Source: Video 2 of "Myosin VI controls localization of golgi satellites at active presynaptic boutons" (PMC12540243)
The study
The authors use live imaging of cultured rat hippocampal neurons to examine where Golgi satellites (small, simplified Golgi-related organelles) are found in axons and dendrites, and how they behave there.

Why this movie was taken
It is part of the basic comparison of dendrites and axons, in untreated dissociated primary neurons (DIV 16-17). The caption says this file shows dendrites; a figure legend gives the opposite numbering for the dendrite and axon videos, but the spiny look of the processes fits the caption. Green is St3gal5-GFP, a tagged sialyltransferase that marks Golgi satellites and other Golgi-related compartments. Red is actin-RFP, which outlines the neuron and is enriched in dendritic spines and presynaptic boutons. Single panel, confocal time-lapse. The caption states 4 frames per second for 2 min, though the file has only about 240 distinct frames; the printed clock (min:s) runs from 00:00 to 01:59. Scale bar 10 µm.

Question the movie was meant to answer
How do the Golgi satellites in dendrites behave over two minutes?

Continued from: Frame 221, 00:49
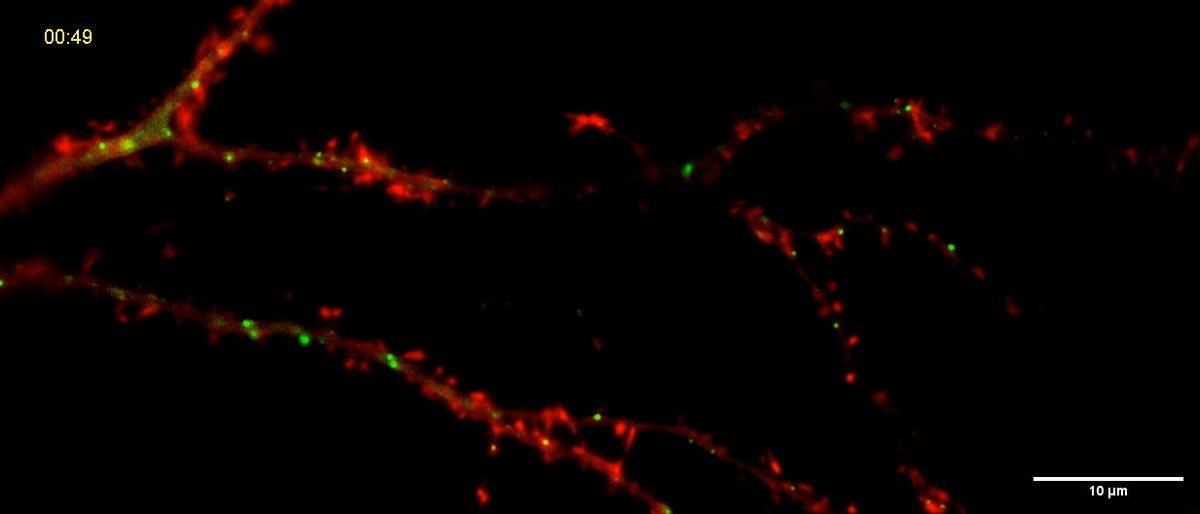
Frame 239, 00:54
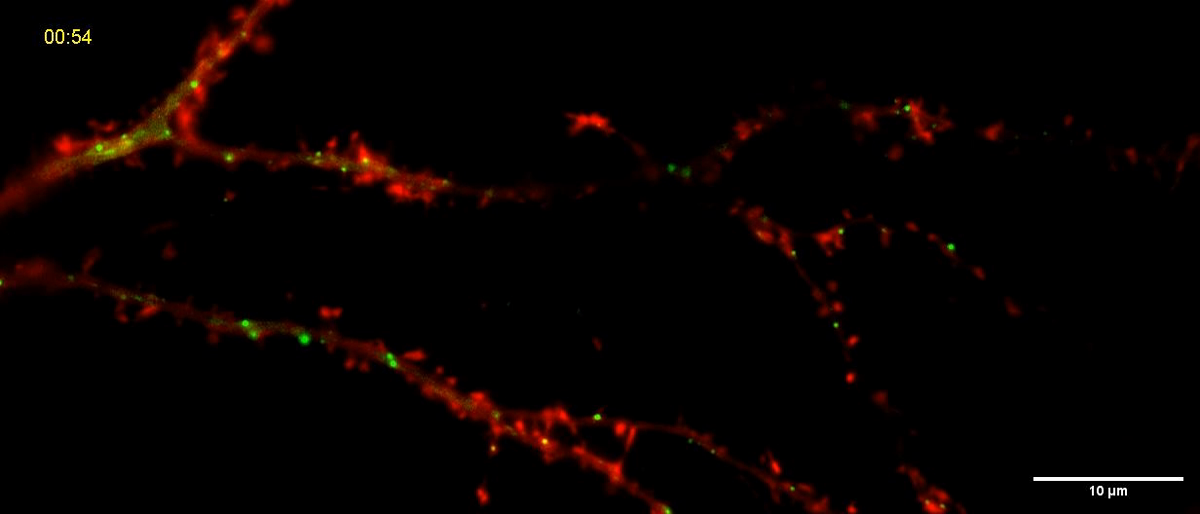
The two distal compartments part, showing that their meeting was reversible. They stay in contact until about 00:51; then one moves off toward the thicker part of the dendrite and two puncta stand clear before 00:53. The leading one advances roughly 0.8 µm in about 1.5 s and then slows, ending about 1 µm from its partner at 00:54, while the other barely shifts. A motor pulling one compartment away from a held partner fits this asymmetry.

The mover came in from the outer side and leaves on the inner side, so it has in effect passed its neighbour after a stop of nearly 20 s. The held partner comes out no brighter than it was before contact, so there is no sign that it gained enzyme. The mover is dimmer, but it had begun to dim before they met. Docking or a pause during passage is therefore likelier than fusion followed by fission, although a small exchange would go unseen.

In the upper trunk, the enzyme body between the stationary satellite and the branch point moves back toward that satellite, a short carrier movement or membrane rearrangement. The lower pairs and the finer distal puncta stay parked.

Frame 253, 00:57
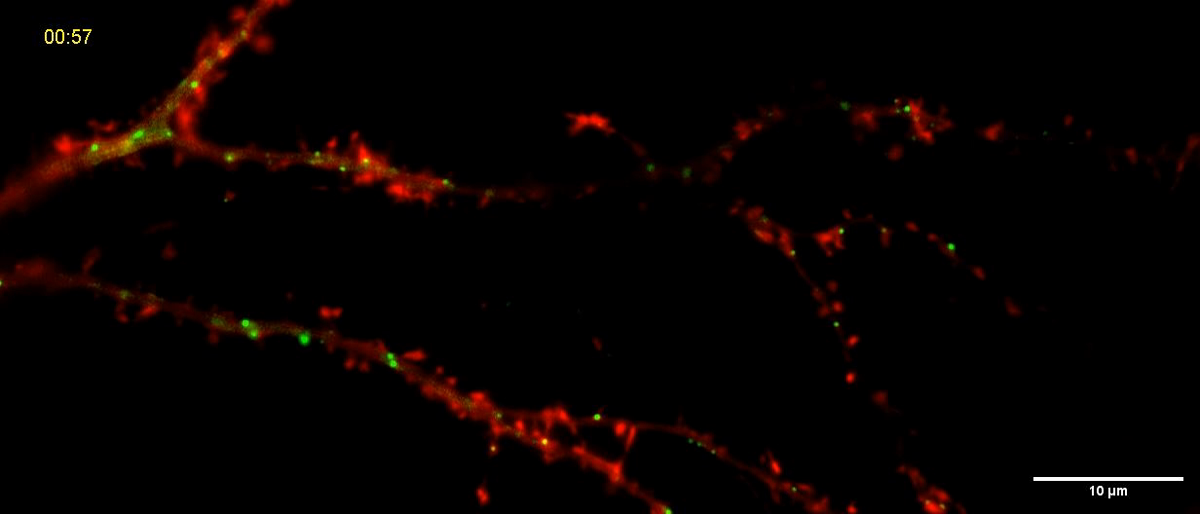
The separated distal compartments move farther apart, probably under motor pull on one of them, and transport in the upper trunk becomes more active. The leading distal St3gal5-GFP punctum creeps toward the thicker part of the dendrite until about 00:56, then covers roughly 0.6 µm in under a second before slowing again. Its partner stays almost still, so their gap widens from about 1 µm to 2.4 µm. An engaged motor on one compartment and retention of the other explain this better than elastic jiggling in a shared tether.

In the trunk, an enzyme-bearing body beside the stationary satellite holds until about 00:56, then travels some 2 µm toward the branch point, becoming brighter and elongated. Before that, a smaller spot runs along the trunk's edge and into the ascending branch between 00:54 and 00:56 at over 1 µm/s, visible in successive frames and so a fast carrier.

The trunk satellite shifts only about 0.3 µm, and the lower pairs remain parked, so motility is still selective.

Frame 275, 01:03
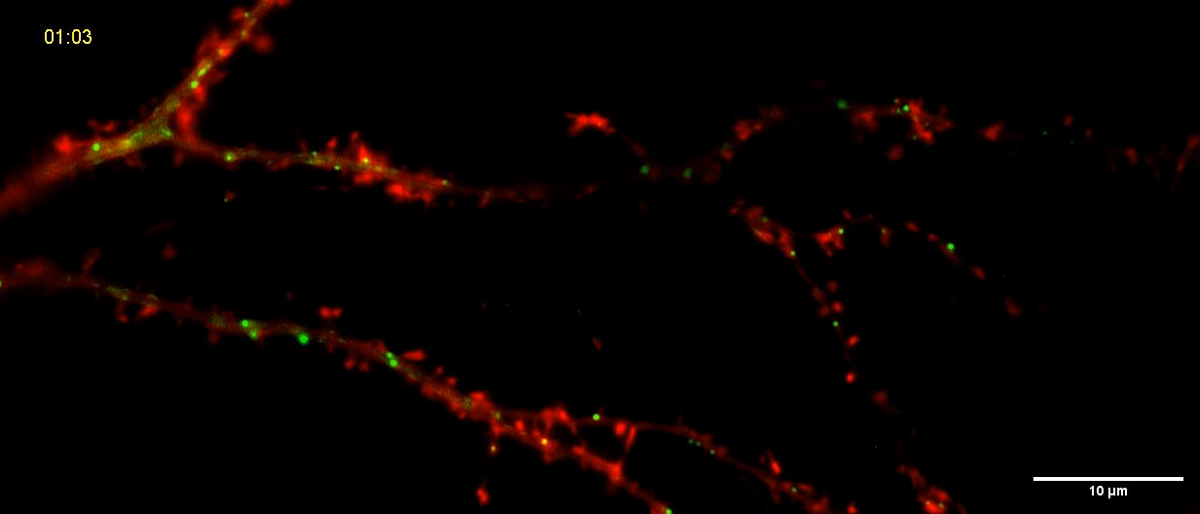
An elongated enzyme-bearing carrier now runs out along the thick ascending branch, so dendritic transport can pass a parked satellite without displacing it. The body that left the trunk satellite reaches the branch point at about 00:58, dims for a moment, and can then be followed almost frame to frame into the branch. It closes in on the parked satellite by 01:01, overlaps it at 01:02 and emerges beyond it by 01:03, covering about 3 µm in the last 3 s. Nearly 1 µm/s, always outward, fits a microtubule motor pulling a tubule or small carrier. The overlap is too brief to suggest stable docking.

Other carriers are moving too. From about 00:59 a fainter St3gal5-GFP streak travels outward along the thinner branch at about 1 µm/s, past its parked satellite. In the outer lower dendrite, a faint carrier runs some 8–10 µm inward and stops short of the outer pair.

The leading distal compartment advances another 0.4 µm by about 01:01 and then pauses. The lower pairs remain parked.

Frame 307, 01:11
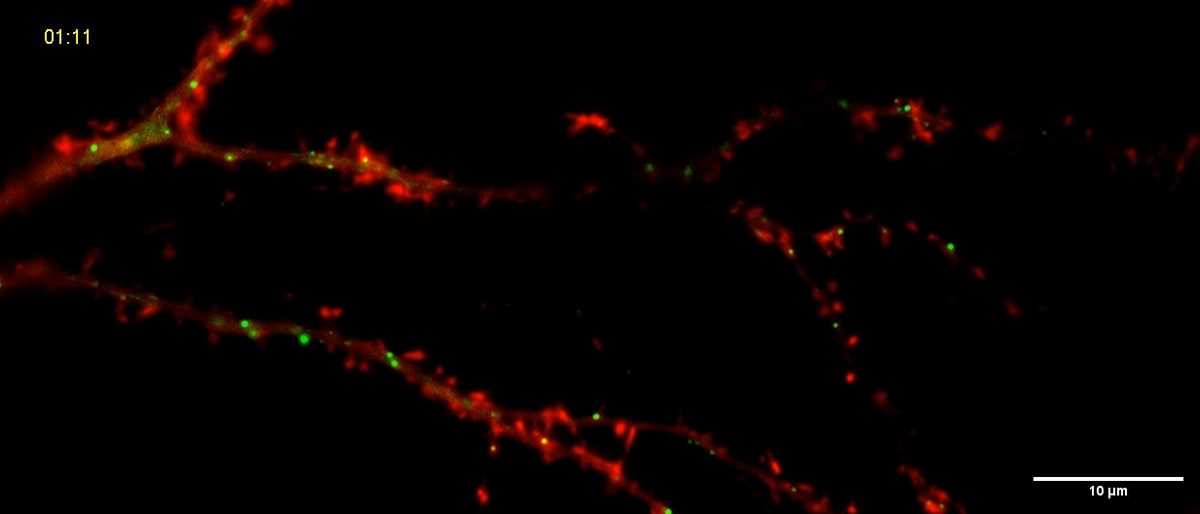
The carrier in the ascending branch keeps running, so this is sustained motor transport and not a short hop. The elongated St3gal5-GFP body already beyond the parked satellite moves outward at a little over 1 µm/s, reaches a resident spot farther along the branch at 01:06, crosses it, and continues toward the edge of view by about 01:08. The satellite it passed has not shifted, and the resident spot also stays, so retention withstands nearby traffic.

Long-range movement occurs in the other shafts as well. In the thinner branch, the faint outward streak passes through the spiny cluster and beyond it, still near 1 µm/s, without dislodging the puncta there. In the lower dendrite, the faint carrier that had run inward turns at about 01:04 and moves some 6 µm back outward, so reversal is not limited to the upper dendrite.

Farther out, the leading distal compartment slips about 0.3 µm back toward its stationary partner over 8 s; relaxation on a tether or an opposing motor could do this. In the trunk, an enzyme spot sharpens near the branch point at 01:04 and blurs without a traceable path. The lower pairs stay parked.

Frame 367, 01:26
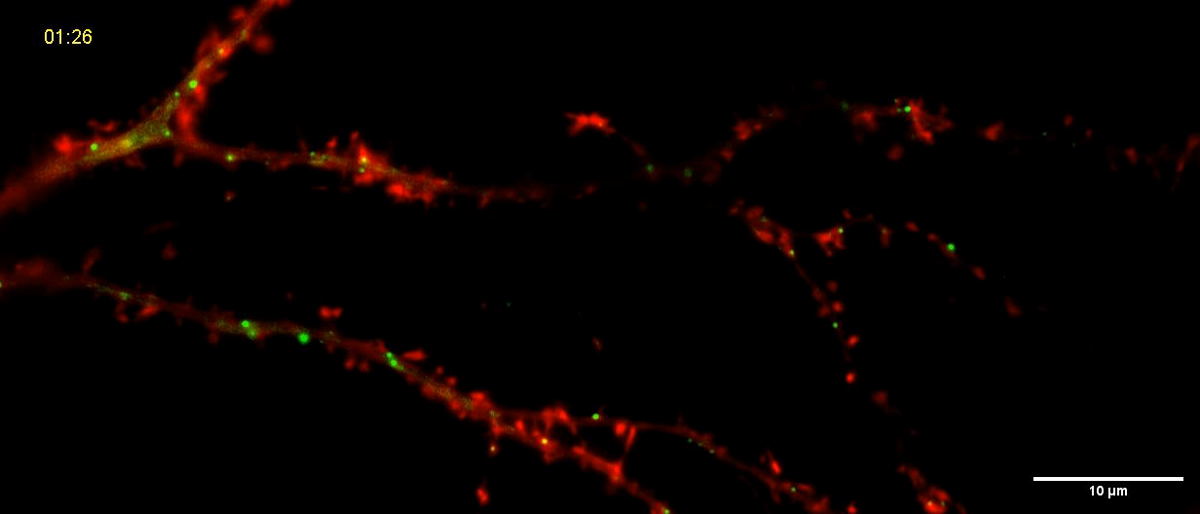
The ascending branch now carries traffic inward as well as outward. A St3gal5-GFP punctum beyond the parked satellite runs inward from about 01:20, passes the satellite at 01:22–01:23 and stops about 1 µm on its branch-point side by 01:25, nearly 5 µm in 5 s on a continuous track. With mixed microtubule polarity, either dynein or kinesin could pull it. The satellite stays put but looks brighter after this passage while satellites elsewhere do not; enzyme transfer is conceivable, though a local focus change could explain it.

In the thinner branch, the same punctum that crept outward earlier, and had since slipped back about 1 µm, sets off again at 01:18 and creeps some 2 µm outward by 01:26. One organelle is making a stop-and-go trip along this shaft.

Between the two dendrites, a small carrier travels along a line with no visible actin at about 1 µm/s and stops at an isolated actin-rich spot at 01:13. This suggests an actin-poor process, probably an axon, with the spot a bouton. In the lower dendrite's narrow part, enzyme draws out into a streak. The bright lower pairs remain parked.

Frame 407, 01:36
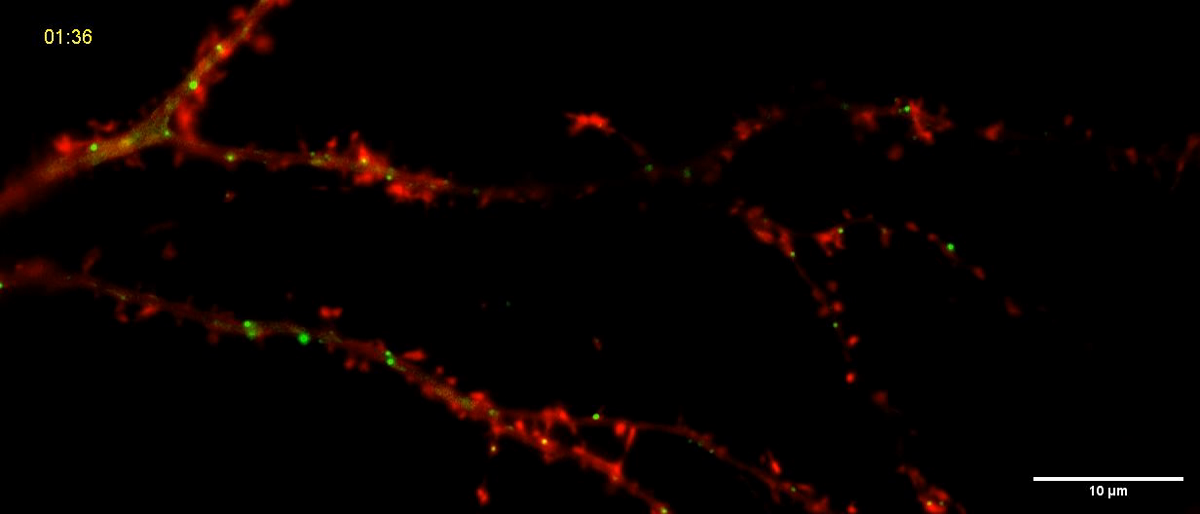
A small carrier near the upper branch point switches direction repeatedly, so its transport is bidirectional and not a committed trip. The St3gal5-GFP punctum that had stopped on the branch-point side of the parked satellite sets off outward at 01:28, passes the satellite and covers about 5.5 µm by 01:31, near 1.7 µm/s. It then turns, comes back about 2 µm and pauses beside a resident spot from 01:34. Opposing motors alternating on one organelle could produce this, as could switches between oppositely oriented microtubules.

In the thinner branch, the same slow punctum moves about 1.9 µm farther outward by 01:36, past a stationary satellite in the spiny stretch. Another spot becomes visible several micrometres beyond, where spines are sparse, at about 01:28 and brightens by 01:33; no arrival can be followed.

In the lower dendrite's narrow part, a spot leaves the enzyme streak and shifts about 2 µm inward by 01:31, so at least some of that streak was moving membrane. The large satellite and bright pairs remain confined, with only about 0.3 µm of shift, and the separated distal compartments stay apart.

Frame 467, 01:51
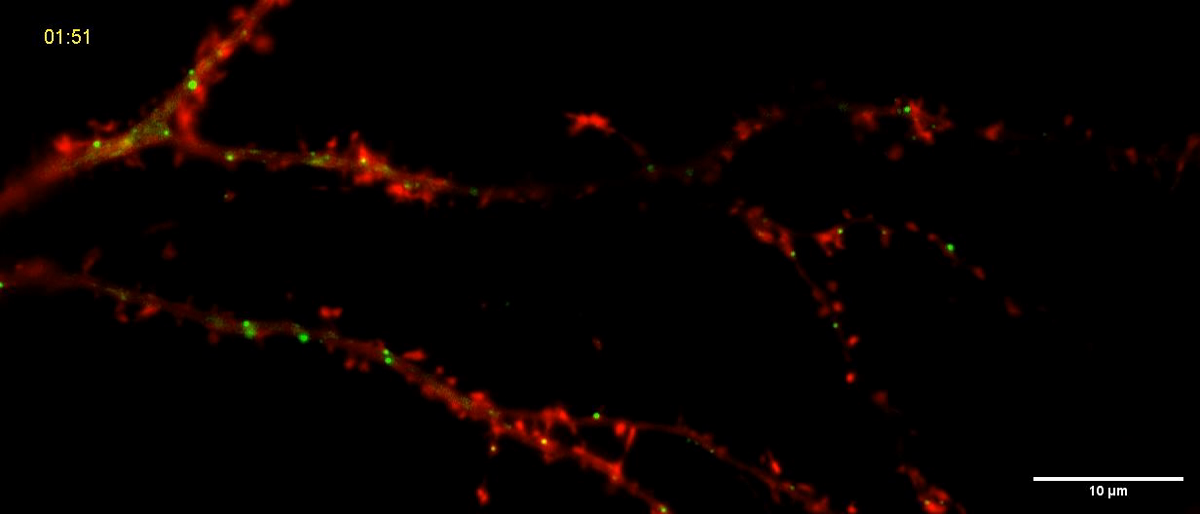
A long motor-like run now crosses the whole visible part of the upper dendrite, while the satellites it passes stay held. An elongated St3gal5-GFP carrier enters the outer ascending branch at about 01:39, passes the parked satellite at 01:43, the branch point at 01:44 and the trunk satellite at 01:46, and fades into the wide end by 01:48. It covers about 18 µm at roughly 2 µm/s, always inward, probably toward the soma. Its shape fits a tubule under tension, though motion during exposure could stretch it.

The smaller shuttling punctum is separate. It runs inward past the parked satellite at 01:38–01:39, waits on its branch-point side while the long carrier goes by, then moves back out by 01:45 and rests just beyond the satellite.

In the thinner branch, the slow punctum creeps about 1.3 µm farther out, while an elongated body on the nearer side hops back inward about 2 µm with pauses. The lower dendrite also carries a faint inward run of about 10 µm. Its pairs and large satellite remain confined, though the outer pair creeps a few tenths of a micron as a unit.

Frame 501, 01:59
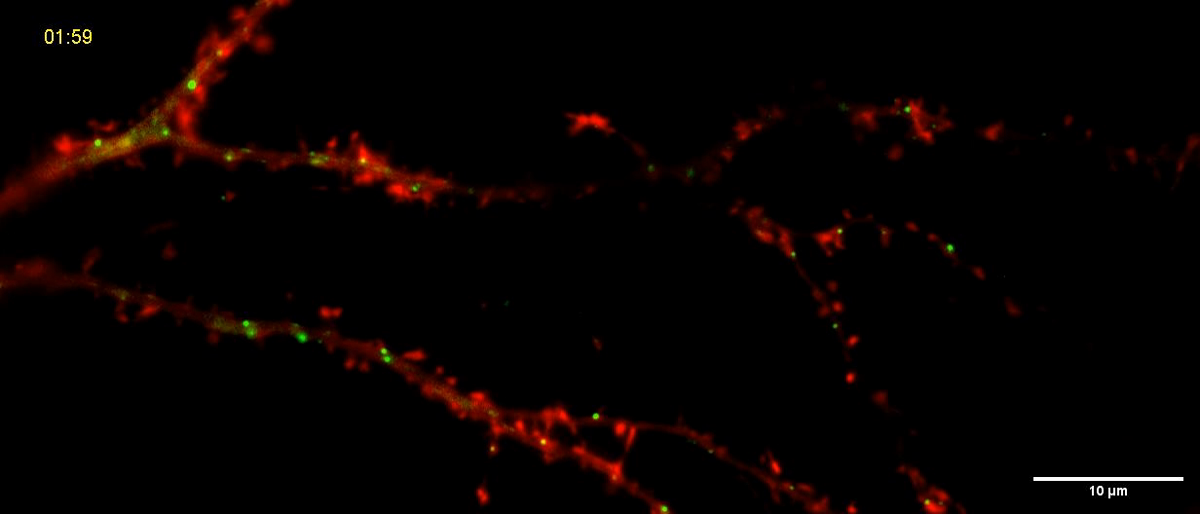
The dendrites end as they began, with most bright Golgi satellites held in place while smaller enzyme-bearing membranes come and go. In the ascending branch, the St3gal5-GFP punctum resting just beyond the parked satellite sets off again at about 01:54 and runs outward, some 4–5 µm by 01:58 at a little over 1 µm/s. It did not merge with the satellite: about 9 s of close contact ended in resumed transport, so the stop was a pause.

At the proximal edge of view, a punctum in the lower dendrite dims after 01:54 and is faint by 01:58. It faded and recovered earlier, so a shift in focus or a small movement across the edge is as likely as departure. In the thinner branch, the slow punctum continues outward by a few tenths of a micron and becomes compact and brighter, and the elongated body that had moved inward settles beside the nearer satellite.

The lower pairs and large satellite shift by only about 0.2 µm. Over two minutes, confinement dominates, probably through tethering, with a mobile minority moving both ways by motor-like runs and pauses.

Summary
These dendrites keep glycosylation enzyme in many small compartments along their shafts, where satellites could modify cargo locally. No sialylation was measured. Most bright St3gal5-GFP satellites stayed in place from 00:00 to 01:59. The inner lower pair and the large satellite crept only about 0.2–0.3 µm, and the outer pair about 0.6 µm as a unit, probably because they are tethered or lack engaged motors. Actin-RFP appears to be one still image, so it maps the spines but says nothing about their dynamics.

A mobile minority made runs, pauses and reversals. A trunk carrier passed a stationary satellite near 00:11, returned at 00:15 and ran inward until 00:29. In the thinner branch, one punctum crept outward in stages through the spiny stretch from 00:34 to 01:59, with one slow slip back. From 00:56 to 01:08 an elongated carrier ran outward past a parked satellite at about 1 µm/s. From 01:39 to 01:48 another ran inward along the ascending branch and trunk, about 18 µm at 2 µm/s. A smaller punctum shuttled past the same satellite between 01:20 and 01:58. Fainter carriers ran along the lower dendrite too. Other changes in the diffuse enzyme fit ER or tubule rearrangement, or focus shifts.

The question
Over two minutes, dendritic Golgi satellites are mostly stationary, while a minority of smaller enzyme-bearing compartments move intermittently in both directions. The movie answers this partly. Confinement is clear: the bright satellites hold their places with almost no common drift. Stimulated dendrites in other work also had non-motile Golgi puncta (PMC8494481). Transport both ways is well supported, because the main runs can be followed at four frames per second.

St3gal5-GFP alone cannot separate satellites from transport carriers. The movie identifies neither tether nor motor, and one field gives no reliable mobile fraction or axon comparison.

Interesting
First, one distal compartment reached another by 00:33, stayed in contact for nearly 20 s, left on the other side by 00:53 and was almost 3 µm away by 01:03. Two lobes stayed visible for most of the contact, and the held partner ended no brighter, so a pause during passage or docking is likelier than fusion. Photoconverting enzyme in one compartment would test transfer.

Second, carriers passed a parked satellite in the ascending branch repeatedly, in both directions, without displacing it, so retention probably acts on individual organelles. Actin patches stall dendritic lysosomes, with myosin Va as a tether (PMC6669925), a candidate here. The satellite brightened after 01:22 while others did not; transfer or a local focus change could explain that. Imaging microtubules and ER, then perturbing actin, microtubules or motors separately, could identify the hold.

Third, enzyme settled at isolated actin-rich spots off the shafts, near 00:30 below the thinner branch and at 01:13 between the dendrites. The second carrier came along a line with no visible actin, which suggests an axon and a bouton. A membrane fill with pre- and postsynaptic markers would tell.

